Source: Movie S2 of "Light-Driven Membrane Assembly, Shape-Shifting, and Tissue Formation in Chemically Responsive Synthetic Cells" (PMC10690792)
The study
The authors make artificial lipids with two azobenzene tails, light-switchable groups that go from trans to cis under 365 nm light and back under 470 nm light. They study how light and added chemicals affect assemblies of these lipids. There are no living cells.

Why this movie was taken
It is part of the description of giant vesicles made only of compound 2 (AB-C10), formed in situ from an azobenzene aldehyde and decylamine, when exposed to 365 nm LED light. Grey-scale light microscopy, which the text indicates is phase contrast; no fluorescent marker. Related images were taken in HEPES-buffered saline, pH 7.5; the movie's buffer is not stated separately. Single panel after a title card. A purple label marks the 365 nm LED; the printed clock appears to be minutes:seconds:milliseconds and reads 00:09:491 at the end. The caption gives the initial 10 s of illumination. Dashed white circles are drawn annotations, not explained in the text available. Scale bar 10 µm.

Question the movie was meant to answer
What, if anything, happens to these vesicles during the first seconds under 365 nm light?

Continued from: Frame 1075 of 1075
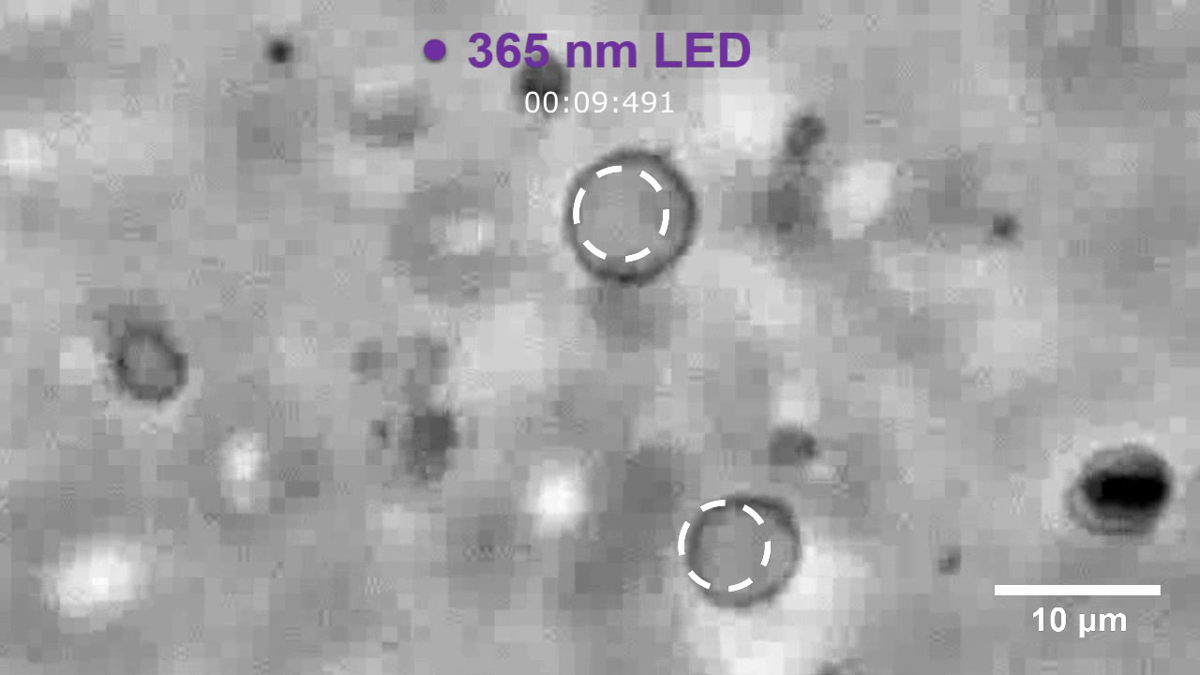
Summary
AB-C10 is a two-tailed synthetic lipid that assembles into closed membranes around water. Light at 365 nm should bend its azobenzene tails from trans to cis, so each lipid takes up more area; the vesicle can stay round as it grows only if its volume also rises.

Before illumination, the vesicles jostled and some flexed, but none grew lastingly. In sample 1, a nested vesicle bulged by 1.3 s of light, widened from about 9 µm at its outer rim to 10.5 µm by 2.9 s and 11.3 µm by 6 s. Growth then tapered, and the rim was level near 11.6 µm for about the last 2 s, while its inner membrane kept changing shape.

In sample 2, neither circled vesicle had clearly grown by 0.76 s. The lower one widened from about 6.0 to 6.7 µm by 1.8 s, then crept to about 7 µm. The upper one became oval by 1.5 s, rounded to about 7.3 µm by 2.8 s, reached 7.7 µm by 3.4 s and ended near 8 µm after another oval phase. None of the three visibly burst or budded. Nearby, a dense core inside a shell drew out from near-round to about twice as long as wide and stayed so.

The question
All three circled vesicles expand within the first seconds of 365 nm light and stay enlarged while it remains on. The movie answers this clearly for these vesicles. In sample 1, frames 328-553 show growth, slowing throughout the later part, and frames 553-604 the plateau; in sample 2, compare frame 814 with frames 856-1075. Unlit stretches of both samples give short size baselines.

It answers only partly for the population and the cause. Three chosen vesicles are few, and neighbouring bodies did not respond uniformly. No unlit run of equal length, non-switching lipid or 470 nm reversal is shown, so heating is not excluded. Switching, water entry and membrane recruitment are inferred.

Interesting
1. The vesicles gained unequal area, roughly 35% for one and 60-65% for two, if spherical. Another azobenzene-lipid membrane gains up to about 25% [PMC10625111], so the larger gains probably draw on folds, extra bilayers or attached lipid. I am moderately confident that packing alone is insufficient. Confocal imaging with a membrane dye could count layers, and micropipette aspiration could measure true area before and during light.

2. The upper vesicle of sample 2 became oval, with little change in projected area, before filling out. Its membrane may gain area faster than water enters, perhaps until the bilayer leaks. Confidence is low to moderate, since turning or contact with the dark body beneath could also contribute. An impermeant dye outside, a range of osmotic conditions and three-dimensional imaging would test this.

3. The inner vesicle of sample 1 did not grow in step with its host; it flattened and bent. It may lack water or spare membrane, or receive less light if the host absorbs strongly. The shape change is clear in projection, but its cause is uncertain. Different dyes in the two compartments, followed in three dimensions at several light doses, could separate these causes.

4. The dense core in sample 2 was never more than about 1.4 times longer than wide in the dark, began to elongate about 1.5-2 s into the light and kept a ratio near 2 at several angles. Densely packed lipid may soften and flow as it switches; the authors' companion movie shows aggregates of the related AB-C12 lipid opening into vesicles over tens of seconds of the same light. This is one body, so confidence is moderate. Three-dimensional imaging of many such bodies with and without light would test it.

